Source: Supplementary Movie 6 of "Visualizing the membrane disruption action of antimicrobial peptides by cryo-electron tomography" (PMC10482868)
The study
The authors use cryo-electron tomography of E. coli minicells and high-speed atomic force microscopy (HS-AFM) of E. coli lipids to study how two antimicrobial peptides, the designed 14-residue pepD2M and the bee-venom peptide melittin, act on bacterial membranes.

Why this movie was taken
It is one of the HS-AFM recordings made to follow a membrane over seconds to minutes with pepD2M. There are no cells: the sample is a bilayer of E. coli polar lipid extract adsorbed on flat mica, imaged in water at room temperature, with pepD2M injected to 16 µg/mL. Nothing is labelled; the orange scale is surface height (by the usual AFM convention, dark is lower and bright is higher; the paper gives no colour key). Mica not covered by lipid lies lower than the bilayer. Single panel, 800 × 800 nm scan, one frame per second; the printed clock runs from 0 to 413 s. Whether 0 s is the moment of injection is not stated. Scale bar 150 nm.

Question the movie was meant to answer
What happens over time to the lipid layer and to the uncovered mica surface in the presence of pepD2M?

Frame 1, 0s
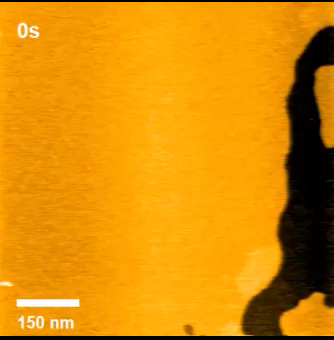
The system is a membrane reduced to its lipids: a fluid bilayer of E. coli polar lipids, known to be mainly zwitterionic phosphatidylethanolamine with anionic phosphatidylglycerol and cardiolipin, resting on mica over a thin water film. Without proteins, cell wall or metabolism, any change must come from lipids, peptide, support and probe. Lipids diffuse within such a sheet, while line tension penalises its exposed rims. pepD2M, like other cationic amphipathic peptides, should bind the anionic headgroups and wedge into the outer leaflet. The test is whether that opens discrete pores, thins the sheet, or strips lipid away from its edges. Mica is also negatively charged, so bare mica could collect peptide or peptide–lipid material.

For now the bilayer is largely intact. A continuous sheet fills most of the field with no resolved pores, and it ends at a sharp, gently scalloped rim along a channel of bare mica that partly surrounds further bilayer patches. One small, shallow depression lies apart from the channel. A slightly raised patch borders the rim, perhaps a different lipid packing or early peptide-rich material. The channel floor is faintly higher toward its lower end, possibly adsorbed material, though scan levelling could produce this. Peptide may already be present, so this is not a certain untreated baseline.

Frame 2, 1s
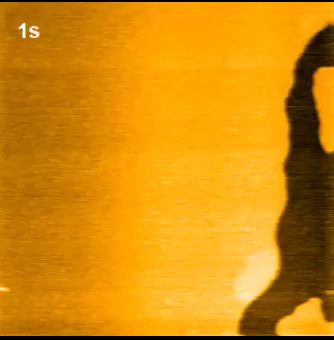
The main bilayer holds its structure over this second, with no pore opening and no clear lipid loss. Its rim keeps the same scallops, and a slight drift probably carried the small depression out of view. If peptide is binding, it has not yet visibly weakened the sheet or freed its edges. Lipids can diffuse far within a second, so a steady rim does not mean that individual molecules are still.

The first change is on the mica. Short raised streaks, only a few scan lines tall, now lie beside the lower patch, where the floor was bare at 0 s. Loosely held lipid or peptide-lipid material that the probe drags could make them. The notch beside that patch also looks deeper and its flank smoother, but the lower part of the scan is stretched relative to 0 s, so this is not good evidence that lipid receded.

The raised patch stays at the same place on the rim and stands out more clearly, so it is a real local difference in the membrane, though whether it is peptide-rich or packed differently remains open. The mica looks higher while the sheet's far side looks lower, which points to a change in scan levelling and weakens the earlier suggestion of adsorbed material there.

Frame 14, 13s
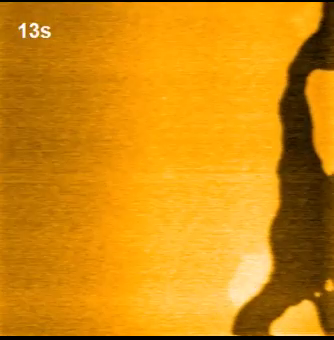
The bilayer still holds together after twelve more seconds with no pores and no measurable loss of lipid, but material has begun to settle on the mica. The streaks beside the lower patch narrow into one fixed particle by about 6 s, on floor that was in view and bare at the start, so this is fresh deposition and not surface exposed by drift. It stays put and brightens slightly, as a lipid fragment or peptide-lipid aggregate would once firmly adsorbed. A larger island comes into view beside it at about 12 s, and drift could account for that one.

The main sheet's rim, the neighbouring patches and the raised patch all shift together by about 15-20 nm, with the scallops and channel width nearly unchanged, so this is stage drift and not lipid spreading or retreating. Drift also brings more of the adjoining patch and the channel into view, so their apparent lengthening is not growth. A fluid rim would normally smooth its scallops under line tension. Their persistence suggests that friction with the mica pins the edge.

The raised patch keeps its size and its place on the rim, which favours a stable local difference in packing or layering over a growing peptide deposit.

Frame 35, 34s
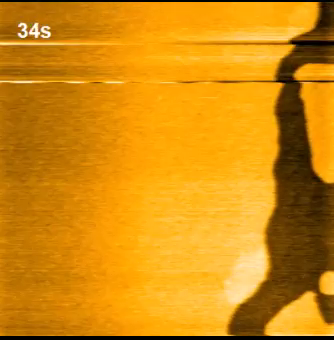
The lipid is remodelling on the bare mica: small islands grow, round up and join the lower patch, while the main bilayer stays intact. The particle that settled beside the lower patch widens into a round island while fully in view, so drift cannot explain its growth. It is still a separate disc at 31 s, and one second later it has fused with the patch, pulling the patch's tip out into a narrow point toward the place it occupied. By 34 s the tip is already blunter. Joining within a second, followed by smoothing, is what line tension would drive in a fluid bilayer.

The larger island becomes a smooth disc for the same reason. The lower patch's tip now reaches close to the disc, and the arm of mica between them narrows at its mouth.

The islands' bilayer-like height suggests lipid rather than peptide alone. The added material could come from solution or from lipid beyond the field, and peptide may be easing the edges, but neither is shown.

The main rim keeps its scallops and no pores open. The kinks in the upper channel coincide with scan-line glitches, so they are not membrane movement.

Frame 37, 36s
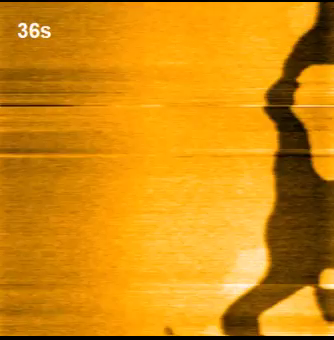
The membrane does not visibly remodel over these two seconds. The main bilayer and its neighbour keep their areas. The sharp bend in the upper channel displaces both facing rims the same way, starts and ends at disturbed scan lines, and changes shape from one second to the next. That is lateral scan distortion, since a real lipid advance or retreat would change the width of mica between the rims. The islands and lower patch also hold steady: the disc keeps its rounded form, and the arm of mica beside it is still open, so the growth seen earlier is slow or intermittent.

A small pit now interrupts the bilayer at the edge of the field, away from the channel. The membrane has drifted slightly inward there, so this is probably the early depression returning to view. A new defect is possible, but since its formation was not seen, it is not evidence of peptide-induced pore opening. The raised patch persists, so it still looks like a stable local difference.

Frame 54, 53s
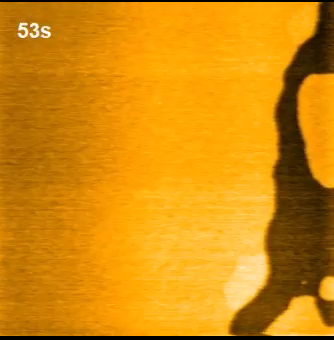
Lipid is still slowly adding to the islands and patches on the bare mica, while the main sheet stays continuous and pore-free. The patch facing the main rim has a smoother, more bowed edge, and the mica between them narrows slightly, by roughly 5-10 nm, since the main rim hardly moves. The small disc also looks larger, though part of it lies out of view.

A tiny raised particle has appeared near the lower patch's tip, on mica that was already exposed. It is first clear at about 40 s and stays at the same spot through 53 s, growing little. It is therefore probably adsorbed, either a lipid fragment or a peptide-lipid aggregate, and could seed another island as the earlier one did. A second particle settling away from any rim supports delivery from solution but does not prove it.

The channel's sharp bend has gone, confirming scan distortion. The pit has drifted out of view, not resealed. The raised patch is now crisply bounded, and a fainter one shows on the upper rim, so a distinct membrane phase or overlying layer is plausible.

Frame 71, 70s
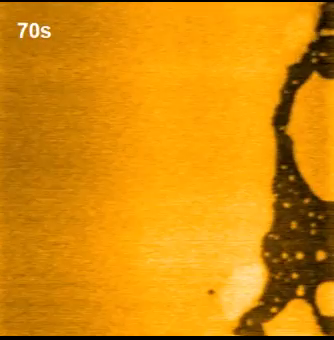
Material is now settling on the bare mica in a burst, while nearby lipid spreads over it. A few particles are present by about 62 s, and dozens, roughly 10-20 nm across, dot the channel by 70 s. They appear on mica already in view and well away from the rims, which strongly favours delivery from solution over edge spreading alone. Cationic peptide probably helps anionic lipid or peptide-lipid aggregates stick to the negatively charged mica, though composition is not shown. The particle seen at 53 s has grown, supporting its role as a seed.

The adjoining patch advances until the channel is only about 25-35 nm wide at its narrowest. It then develops pointed projections, and the main rim roughens, probably because particles are fusing with these edges before line tension can smooth them.

A pit about 13 nm wide now interrupts the main bilayer beside the raised patch. It is absent at 68 s, faint at 69 s and plain at 70 s, the first defect seen to form in view. Its apparent depth is only about 40% of the step from sheet to mica, so it may be a dimple in the outer leaflet and not an open pore, although the probe may not reach the floor of so narrow a gap. Whether peptide caused it is not shown.

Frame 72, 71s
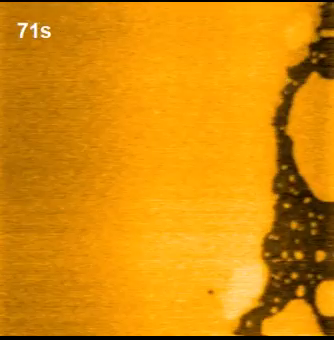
Material keeps settling on the bare mica, and the particles already there are firmly held. Most of those seen at 70s occupy the same positions a second later, so they are adsorbed and not drifting over the surface. A few fainter ones have joined them, mainly among the particles near the lower patches, which continues the delivery from solution. Electrostatic bridging by cationic peptide could explain such tight binding, but the height map cannot identify it.

At the upper channel, the main sheet gains material at its rim: a new particle touches the edge, and a nearby stretch seems to advance by roughly 10 nm while the opposite patch hardly moves. The lower patch's angular corner has become rounded, as expected if line tension is smoothing a fluid edge.

The pit beside the raised patch persists without clear widening, so it is a real defect lasting at least two scans, neither resealing nor spreading yet. Whether peptide stabilises it remains unknown.

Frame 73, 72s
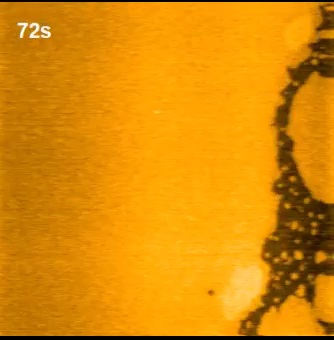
The membrane fragments on the mica are coalescing: the lower patch and the rounded patch beside it have joined within this one second. The arm of mica that separated them is now bridged by bilayer partway along, leaving a short cleft above the junction and a closed-off remnant below. Such a rapid merger fits fluid bilayers, whose fusion removes costly exposed rim. The rounded patch has also advanced by roughly 10 nm, and its new corner is still angular, probably because line tension has not yet smoothed it. A particle at the lower patch's tip now almost touches the membrane, suggesting that deposits also feed these edges.

The channel beside the lower patch narrows from both sides, so the main sheet gains lipid there too. Most particles keep their positions, with a few more between them, so delivery continues.

The pit persists at about the same size. Lipid is filling mica, while this lone defect neither spreads nor reseals; peptide's role in either remains inferred.

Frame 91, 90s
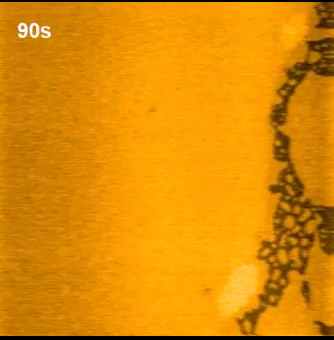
The deposits on the mica are growing into small membrane islands, so the channel is becoming a patchwork of bilayer. Most particles stay anchored while they widen to roughly 25-35 nm; some elongate and join, and the largest approach the height of the surrounding sheet. The rounded lower patch gains fastest early. By 73 s it has itself advanced about 30 nm, and the large deposit in front of it has spread into a slab held off by a thin slit. The slit is gone at 75 s, which carries the patch's edge forward by about 60 nm since 72 s. Absorbing whole deposits is thus one way the patches grow. Later, lipid bridges the upper channel at narrow places, breaking it into pockets.

Many islands stay separated by thin gaps instead of merging at once. Adhesion to mica or peptide-covered rims may slow their fusion, but neither is shown. The gaps look shallower, perhaps because of adsorbed material or because the probe cannot reach their floor.

New membrane of ordinary height now lies between the raised patch and the mica. The pit in the main sheet keeps its depth until about 80 s, then becomes shallower without narrowing, so it fills in instead of closing from its sides. A second, fainter dimple appears elsewhere in the sheet at about 83 s, too shallow to call a pore. Net lipid gain still dominates.

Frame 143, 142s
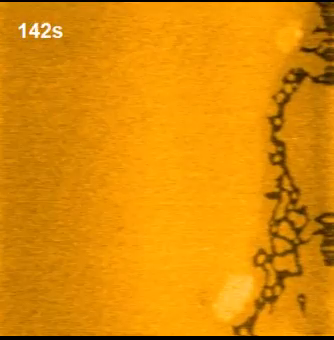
The deposited islands are maturing into membrane: they grow, merge and fill the mica channel with fewer, larger bilayer pieces. Two neighbouring islands stay separate until about 125 s, share a notched outline by 133 s and form one broad piece by 142 s, as line tension would favour. Late in the interval, the two large patches join across the inner end of the mica cleft between them. Lipid also broadens the bridge across the top of the channel, and the enclosed mica remnant inside the lower patch shrinks. The gaps narrow to about 10 nm but often persist, leaving a foam-like network. Peptide-coated rims, adhesion to mica or hydration repulsion could delay fusion; none is resolved.

The membrane added along the main rim looks slightly lower than the original sheet, by roughly a tenth of the early sheet-to-mica step, along a boundary that follows the old rim. Peptide-thinned lipid or a different composition would fit, but scan levelling limits the height reading. Meanwhile the raised patch has begun to shrink, so its material is being lost or is relaxing to ordinary height.

Both dimples in the main sheet become shallow but remain faintly visible at 142 s. Neither spreads into lasting damage.

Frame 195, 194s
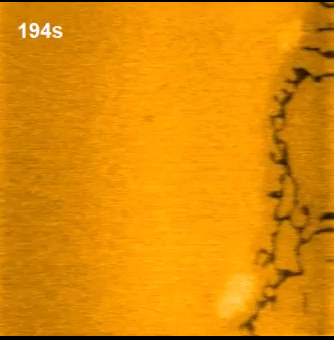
The membrane is consolidating: islands fuse with one another and into the main sheet, removing exposed rim as line tension would favour. Three stacked pieces in the lower channel stay separate until about 159 s. The lower two join by 168 s and the third by 177 s, giving one piece about 120 nm long whose notched outline then smooths. Narrower islands above join similarly. Along the main rim, islands once ringed by gaps become partly continuous with the sheet, leaving hook-shaped clefts. Outer mica areas shrink to slits.

Long waits followed by quick joining suggest that starting contact is the slow step, with lipid flow reshaping the join afterward. Peptide on the rims or pinning to mica could cause the delay. With no new particle burst, fusion now dominates visible delivery, though narrowing gaps still imply lipid spreading or addition.

The two shallow dimples inside the main sheet persist near the places where they first appeared. The clearer one, about 20 nm wide, lies where the second dimple appeared at about 83 s, so it is not a new defect. Long-lived fixed sites in a fluid sheet suggest a pinned feature, such as a peptide-rich spot or an irregularity on the mica beneath; neither looks like a resolved pore.

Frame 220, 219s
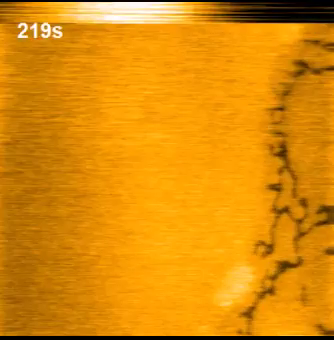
The membrane has slowed to near arrest, with most of its narrow seams surviving another 25 seconds. The hook-shaped clefts, the tapered notch in the main rim and the broad lower island keep their shapes as the whole network drifts by roughly 20 nm. One join does occur: the seam between the oval island and its small round neighbour is traceable until about 213 s and is missing from 215 s onward, so these pieces have probably fused. Line tension alone should close such narrow gaps, so their persistence strengthens the idea that contact is limiting. Peptide-coated rims or adhesion to mica remain possible brakes.

The dimple in the main sheet changes outline from scan to scan but stays at its site and never visibly deepens into a pore. The raised patch keeps its place but is now only about two-thirds of its area at 90-105 s, so it is slowly being lost while the seams around it barely change. A scan disturbance at 219 s blanks the first lines and blurs the upper seams, and drift exposes more of the outer slits, so their apparent widening is not good evidence of lipid loss.

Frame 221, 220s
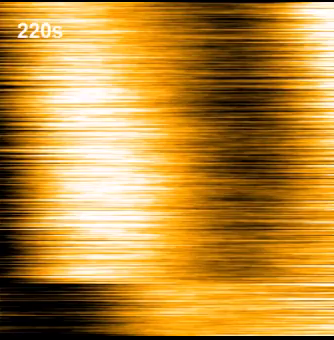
The membrane's state cannot be read in this second, because the probe has lost reliable tracking of the surface. The main sheet, the seams and the raised patch all vanish together into broad bands broken up line by line. Peptide dissolving the bilayer would be expected to leave rims, fragments or a flat mica floor, so the dark areas are not pores or stripped lipid, and the bright ones are not new deposits.

At 219 s the first scan lines were already lost and the upper seams looked broken, while the lower seams and raised patch stayed legible, so that disturbance was probably the start of this loss. A probe adjustment or a disturbance of the liquid could be responsible; neither is shown.

The bilayer was nearly arrested just before, so it has probably changed little. If the hook-shaped clefts, the notched rim and the raised patch return with the same shapes, that would support this; any difference could not be timed within the gap, or cleanly separated from probe damage.

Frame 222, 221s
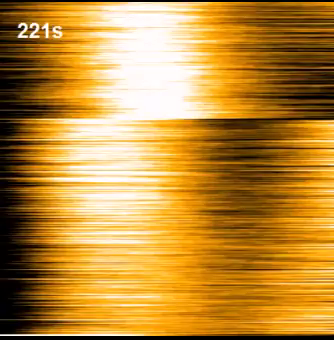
The membrane remains unreadable for another second, so nothing can be said about whether lipid was gained, lost or fused. No rim, seam, island or raised patch appears anywhere. The broad bands instead jump sideways across the whole width at a single scan line, having made a similar jump at a different line in the previous scan. Neighbouring scan lines are only milliseconds apart, and lipid flow or peptide action could not rearrange 800 nm of bilayer along one straight boundary in that time. This strengthens the view that the probe is not following the surface, perhaps because it has lifted off or is being readjusted.

The bilayer and its adsorbed islands probably still lie beneath, and lipid diffusion and peptide binding should continue unseen. The last usable evidence remains the nearly arrested network at 219 s. A longer gap makes later differences harder to date, and a different area may be scanned when tracking returns, so the hook-shaped cleft and raised patch will be needed to confirm it is the same membrane.

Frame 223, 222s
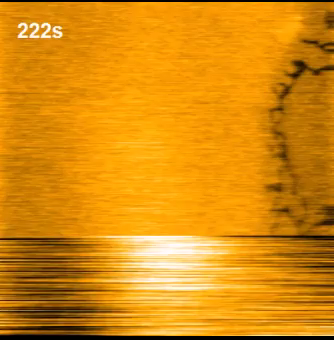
The membrane has come through the gap intact: where the probe follows the surface again, the same kind of lipid network is back, with a continuous, pore-free main sheet bordered by a chain of narrow seams. The upper hook-shaped cleft and the tapered notch still interrupt its rim, much like those at 219 s, so this is probably the same membrane. The large raised patch and the lower curled cleft lie in the part of the scan that is still untracked, so they cannot confirm it. This supports lost tracking over peptide dissolving the bilayer, since stripped lipid could hardly rebuild such fine seams within a few seconds.

Bilayer pieces along the rim remain separated by thin gaps, which fits the near arrest seen before. Some lower seams look faint, but fusion, adsorbed material or incomplete probe contact could each explain that.

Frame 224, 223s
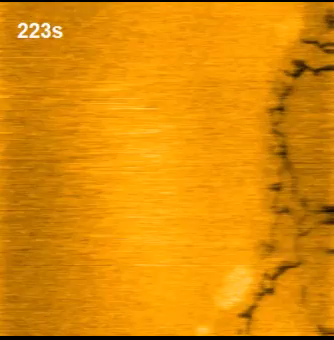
The bilayer is fully readable again and has survived the gap as the same continuous, pore-free sheet, still divided from its neighbours by thin seams. An elongated raised patch, roughly 110-120 nm long, sits on the main sheet beside the lower rim, and the tapered notch keeps its place and shape, so this is very probably the same membrane. The patch lay within the untracked part of the previous scan, so its return is not new deposition. Its survival argues for a stable lipid phase or overlying layer over loosely held peptide.

The seam beside the upper hook-shaped cleft looks fainter and more broken than a second ago, though nothing has shifted. Lipid may be bridging it, but many seams fade together in this scan, taken just after tracking returned, so poorer probe access to narrow gaps is more likely. Farther along, the lower seam stays open beside the raised patch, so consolidation is still incomplete. No sign of peptide-driven lipid loss appears.

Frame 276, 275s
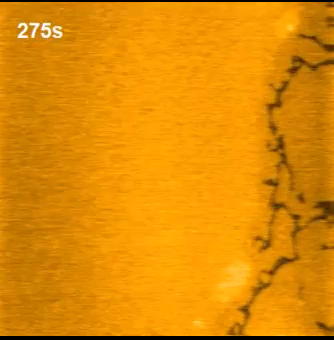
The bilayer continues to consolidate slowly, closing short stretches of seam while the wider network and the pore-free main sheet persist. The seams that looked broken at 223 s are sharp and continuous again at 224 s, so that fading was poor probe access and not lipid bridging.

Two tiny islets in the upper seam lose their surrounding gaps one after the other. The larger is still fully ringed at 240 s, and by 244 s its gap toward the adjoining patch is gone; the smaller is distinct at 249 s and has merged by about 251 s. Each was probably absorbed by fusing with membrane beside it, within a few seconds of first contact. Farther along, a branch of cleft shrinks to an isolated spot by 275 s, and the mica slit enclosed within the lower patch nearly disappears. Neighbouring seams remain clear at 275 s, which supports real local healing.

Small or dead-end gaps seem to close first, while long seams resist, as if contact between facing rims remains limiting. The membrane filling in along the main rim still sits slightly lower than the original sheet along a sharp boundary, so the two have not visibly blended. The large raised patch persists but keeps shrinking and losing its crisp outline. A tiny protrusion on the upper one may be adsorbed lipid or peptide-lipid material.

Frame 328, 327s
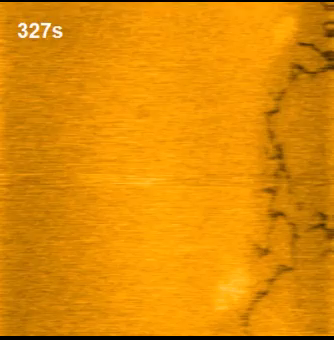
The bilayer is still closing its last gaps, but very slowly, and the main sheet remains free of resolved pores. A tiny islet in the seam beside the large raised patch loses its surrounding gap by about 301 s, probably by fusing with the main sheet. The old mica slit enclosed in the lower patch fades to a faint short mark, so that remnant is filling too. At the outer edge of the field, the branches of the widest mica pocket narrow into thin, forked clefts by about 310 s. An islet inside the pocket comes and goes with drift at the scan edge, so its reappearance near 290 s is not new membrane, and a wider gap still lies at the edge.

The long seams, curled cleft and tapered notch hold their shapes through 318 s, so their facing rims still resist joining; peptide-coated edges or adhesion to mica remain possible causes. Their sudden fading at 327 s affects most seams together, so it reflects poorer probe tracking, not sudden fusion.

A faint dimple, roughly 30 nm wide, is still present near the main-sheet site where a dimple appeared at about 83 s, and it does not deepen. The large raised patch persists at a reduced size, while the tiny protrusion on the upper one comes and goes and may be loosely held.

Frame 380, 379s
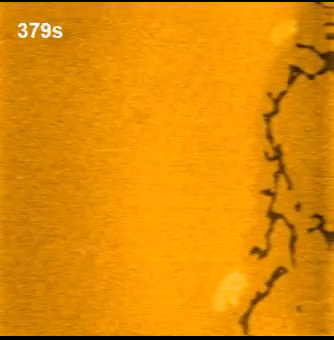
The bilayer has made a small but telling join: membrane now links the main sheet to the adjoining patch. The tongue of bilayer beyond the lower curled cleft was already part of the main sheet, but its far side was cut off by a seam running down to the lower seam. That corner stays closed off until about 353 s, weakens by 362 s and is open membrane from about 373 s, a bridge roughly 15-20 nm wide at 379 s. The remaining seams are at their sharpest at 379 s, so poor probe access cannot explain this break. Lipid can now probably diffuse between the two regions, as expected once facing rims make contact.

The other seams keep their courses, so closure remains slow and local. Their darker, wider look at 379 s affects all of them together and suggests better probe access, not peptide stripping lipid. Their return by 336 s confirms the tracking loss at 327 s.

The faint spot in the lower part of the adjoining patch lies where the mica slit was enclosed when the two lower patches fused at 72 s. It is probably the last remnant of that slit, not a new peptide defect. The main sheet shows no resolved pore, and the large raised patch persists.

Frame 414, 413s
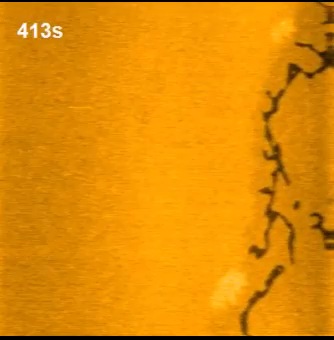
The bilayer has nearly stopped changing. The bridge between the main sheet and the adjoining patch stays open for all 34 seconds, so this was a lasting fusion. The tapered notch, curled cleft and long seams keep their courses while the network drifts by under 10 nm. The remnant of the enclosed mica slit is nearly gone by 413 s, so it healed instead of spreading. The large raised patch survives with a ragged outline, at only about half its area at 90-105 s; the upper one keeps changing outline and may hold loosely bound material. Membrane added along the main rim still looks slightly lower than the original sheet, so the two have not visibly blended.

Across the movie, lipid-like material settled on bare mica, grew and fused until mostly narrow seams remained, with no lasting resolved pore in the main sheet. The lipid's source is unseen. In the carpet model, peptides and lipids leave the membrane together as aggregates or micelles [PMC8465339], so pepD2M may have stripped lipid elsewhere that redeposited here. Without a peptide-free control, its role in deposition, or in holding the last rims apart, remains a guess.

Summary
Lipids diffuse within this supported bilayer, line tension penalises its exposed rims, and mica can pin both the rims and adsorbed material. The main sheet began continuous, with a scalloped rim along a channel of bare mica (0 s). A first particle settled by about 6 s, grew into an island and fused with the lower patch at 32 s. From about 60 to 70 s, dozens of particles settled on mica away from the rims. They stayed anchored, widened and fused into islands (72-90 s), which became a foam-like network (142 s). Further fusion (159-177 s) gave way to near arrest by 219 s. The probe lost the surface at 220-222 s, but the network returned intact. Later closure was slow: small ringed islets merged (244-251 s), and the main sheet joined its neighbour by about 373 s. At 413 s narrow seams remained. A pit, apparently under half the sheet-to-mica step deep, formed in the main sheet at 69-70 s and became shallow after 80 s. A second, shallower dimple appeared at about 83 s and persisted near one site. Meanwhile the raised patch shrank to about half its area.

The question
Partly answered. The descriptive outcome is clear: lipid-like material deposits on uncovered mica, grows to near bilayer height and fuses until most of the mica is covered, while the original sheet stays continuous. The frames at 53, 70, 90, 142 and 413 s show this best. No spreading pores or net lipid loss appeared in this field. Redeposition of lipid stripped elsewhere by pepD2M is plausible: the carpet model has peptide and lipid leaving as aggregates [PMC8465339], and another pepD2M recording from this study, starting at 460 s, shows holes widening over about 50 s and then largely filling. The source here was never seen. Without a peptide-free control, a stated injection time or chemical identification, the movie cannot show that peptide caused the deposition.

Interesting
1. Deposition came as a burst after about a minute of slow growth. Lipid-peptide aggregates may have to form or arrive before sticking to mica. The burst is well supported; the cause is a guess. Vary peptide dose and injection time, run peptide-free controls, and measure released lipid by light scattering.

2. Narrow seams survived for minutes, whereas membrane pieces in contact could join within a second (32 s, 72 s). Peptide-coated rims or mica adhesion may block contact. Persistence is certain; the brake is unknown. Compare rinsed, high-salt and peptide-free samples, and follow labelled peptide.

3. The added membrane did not visibly blend with the original sheet: a faint step, roughly a tenth of the early sheet-to-mica height, followed the old rim to 413 s, although lipids in a fluid sheet should mix within seconds. The raised patch kept a separate height too, yet shrank from about 7,700 to 4,000-4,500 nm² between 90-105 s and the end, so its material relaxes or leaves. Different phases, peptide-thinned new membrane or an overlying layer are guesses. The step and the shrinkage are measured; exact heights are not, because scan levelling shifts. Measure height and stiffness in calibrated data, vary cardiolipin content, and warm the sample.

4. The dimples stayed near fixed sites without opening. CM15, another cationic peptide, made defects spanning the whole 4 nm bilayer in the same lipid extract, some of which resealed [PMC10672887]. pepD2M may therefore disturb mainly the outer leaflet, though narrow pits can be deeper than a probe shows. Use sharper probes and compare doses.

